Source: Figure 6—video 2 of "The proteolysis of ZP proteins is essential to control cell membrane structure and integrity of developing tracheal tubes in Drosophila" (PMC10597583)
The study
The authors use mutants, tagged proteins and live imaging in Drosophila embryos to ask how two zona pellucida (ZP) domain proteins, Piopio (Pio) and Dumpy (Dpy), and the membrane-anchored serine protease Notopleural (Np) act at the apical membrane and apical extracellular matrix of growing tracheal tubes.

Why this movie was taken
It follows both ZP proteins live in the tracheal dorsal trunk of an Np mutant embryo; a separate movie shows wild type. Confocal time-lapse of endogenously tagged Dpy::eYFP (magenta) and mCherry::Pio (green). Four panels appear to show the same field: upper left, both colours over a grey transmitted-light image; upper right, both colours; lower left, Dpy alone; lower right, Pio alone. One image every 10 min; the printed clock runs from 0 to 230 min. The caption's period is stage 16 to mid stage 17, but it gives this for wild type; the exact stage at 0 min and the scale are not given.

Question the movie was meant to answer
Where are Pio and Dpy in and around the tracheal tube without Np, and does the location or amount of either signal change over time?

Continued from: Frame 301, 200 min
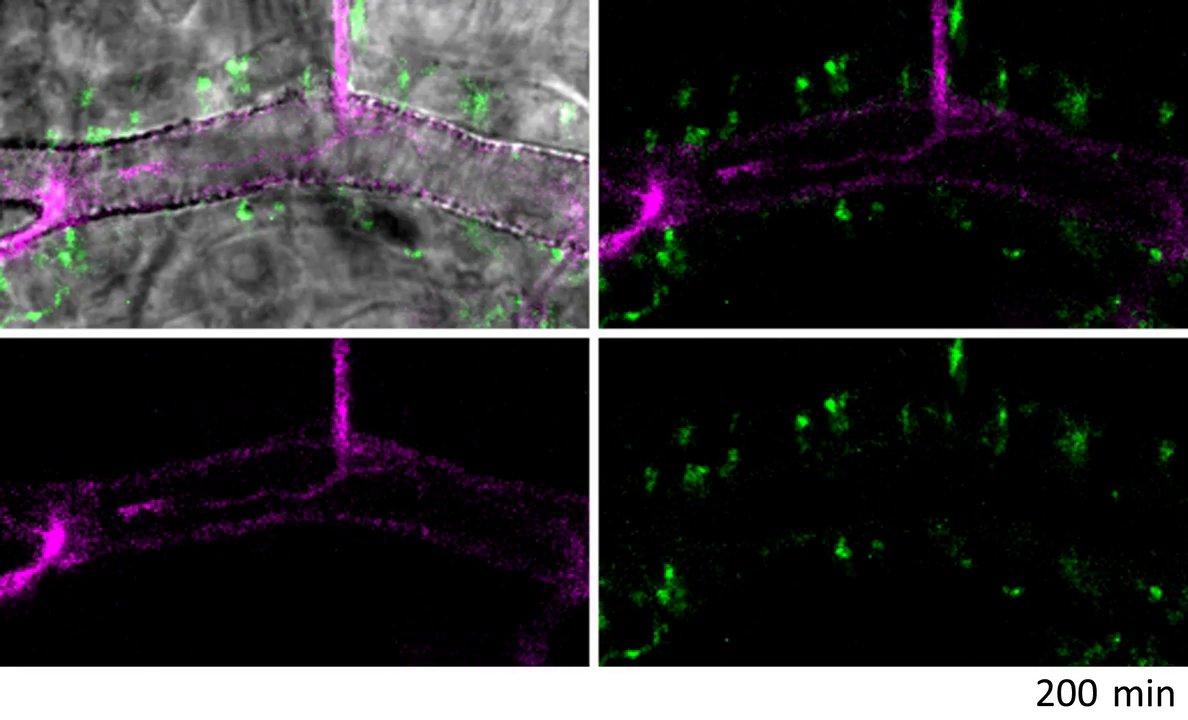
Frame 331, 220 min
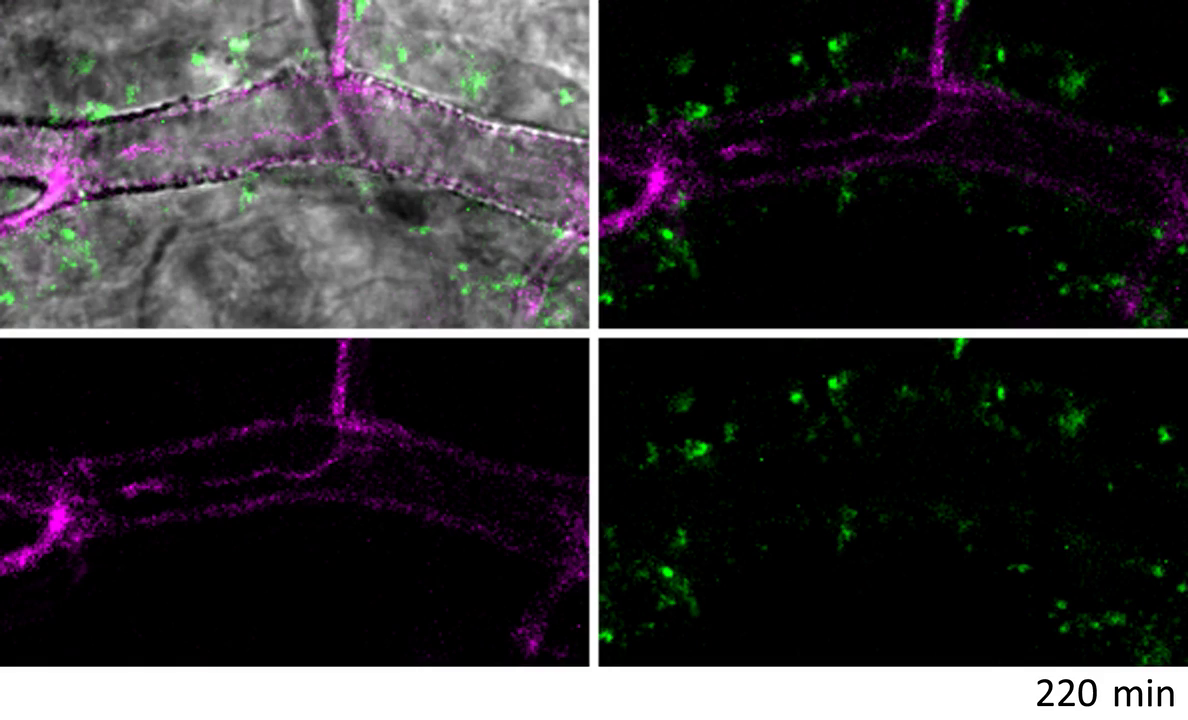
Without Np, the Dpy matrix still moves as one with the tracheal tube and shows no sign of clearance. At 220 min the dorsal trunk, its branches and the neighbouring tissue are displaced together toward the middle side branch, by about a quarter of a tube width, with little change in the trunk's shape or width. A twitch of the embryo or a shift on the stage would do this. The luminal strand is carried along in register with the walls, in shallow waves near the branch base, and stays attached there, as a matrix held by the tube would. The fork along the wall is less distinct. In the far-end side branch, Dpy dims at 210 min and is stronger at 220 min, when the branch walls are sharp again, which favours focal movement over new secretion.

Pio still does not accumulate in the lumen. By 210 min, a curved row near one end and a compact clump outside the wall opposite the side branch break into smaller, dimmer puncta; by 220 min others line up beside the far-end branch. Vesicle dispersal or tissue movement could explain this. The small Pio speck persists just inside the wall, with no spread. No gas appears.

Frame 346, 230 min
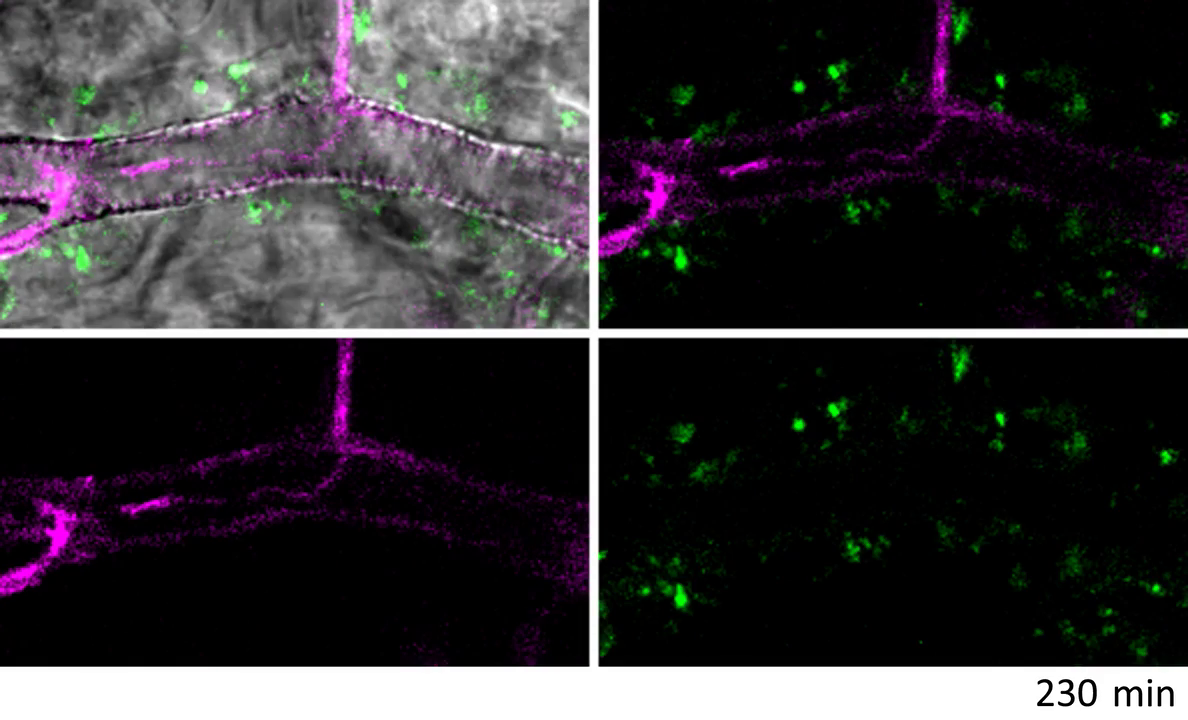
Without Np, the tracheal tube ends the movie with its Dpy matrix still in place and no detectable Pio build-up in the lumen. The dorsal trunk and surrounding tissue return to where they were before the displacement at 220 min, and the strand returns with them, now stepping in a wavy course up to the branch base. So quick and full a return marks passive movement rather than growth, and the strand is still tethered at the branch. The short, thick Dpy piece straightens into a brighter rod, while Dpy in the far-end side branch drops by half. Such opposite changes within ten minutes suggest tilt or focal movement rather than secretion or clearance; the slightly narrower trunk near the branch may have the same cause.

Several Pio clumps outside the tube become hazier, and the speck inside the wall is reduced to a faint trace without spreading. Over 230 min, Pio stayed mostly outside the lumen, no gas appeared, and Dpy persisted, although its luminal strand is about a third fainter than at the start while the walls are not. Persistent Dpy matches earlier work, in which Np mutants failed to degrade luminal Dpy or fill with gas [PMC6331135]. The pattern also fits a requirement for Np in releasing Pio, which this embryo alone cannot test.

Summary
Dorsal trunk cells secrete ZP proteins and chitin into an apical matrix that lines and fills the airway, helps shape it, and must be cleared before gas filling. In this Np mutant, Dpy is already secreted at 0 min: it lines both apical walls, forms luminal strands and fills three side branches. The wall lining keeps its strength throughout. The main strand keeps its link to the middle branch base; it bends more sharply by 110–170 min and relaxes by 200 min. At 220 min the whole tissue shifts by about a quarter of a tube width and is back by 230 min, and the strand moves with it. Dpy therefore behaves as a flexible, tethered matrix. Luminal Dpy does fade in this plane: the strand by roughly a third, and the far-end lumen and branch by more, partly recovering at 200 and 220 min when that branch refocuses. It is not cleared.

Pio stays mainly in puncta and clumps outside the lumen, which repeatedly regroup, probably through vesicle traffic and tissue movement. One speck recurs just inside the same stretch of wall from 30 min, drops out at 130 min, returns at 140 min, and is a faint trace at 230 min. It never spreads. Tube width near the middle branch stays nearly constant, coarse wall bumps persist, and no gas appears.

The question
Without Np, Dpy stays at the apical walls, in the luminal strand and in the side branches, whereas Pio stays mostly outside the lumen (0, 60, 110, 200 and 230 min). In the study's wild-type movie, luminal Pio is also hardly detectable up to about 80 min but then rises roughly tenfold by 120–160 min. There the thick Dpy strand gives way to diffuse Dpy filling the lumen by 150–160 min, and that haze about halves by 190 min. Neither step occurs in the mutant, which agrees with earlier work that Np is needed to degrade luminal Dpy [PMC6331135]. So the movie answers the location question well and supports a role for Np in bringing Pio into the lumen and in breaking up Dpy. It cannot show whether Pio is held at the apical membrane, because wall-associated Pio is near background and cells are unmarked. With one embryo each, possibly different ages and different display settings, amounts cannot be compared exactly. The lack of gas says little, since the wild-type tube is not gas-filled by the end of its movie either.

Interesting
1. Luminal Dpy near one end of the segment looks diffuse at 0 min but is a compact rod by 10–20 min, which kinks and straightens without dispersing. It could be locally condensed or bundled matrix. Its persistence is clear, but its formation is uncertain because focus changed. In the study's bleaching movie of an Np mutant, luminal Dpy did not recover within an hour, so the rod is probably static too; fast z-stacks with a chitin probe could show how it forms.

2. The main Dpy strand stays joined to the side-branch base while it bends, and it fades while the wall lining does not. Branch matrix may anchor the trunk's matrix, and the strand may thin or tilt out of the plane. Continuity is fairly clear, but its mechanics are a guess. Z-stacks would separate loss from tilt, and laser-cutting the strand and measuring recoil would test tension.

3. An elongated Pio body runs beside the middle side branch in every image from 10 min on, while other Pio clumps regroup. It could be a stable store in a branch cell or belong to a neighbouring cell. Its persistence is clear, but its identity is unknown. Membrane, Golgi and endosome markers with photoconvertible Pio could identify it and its turnover.

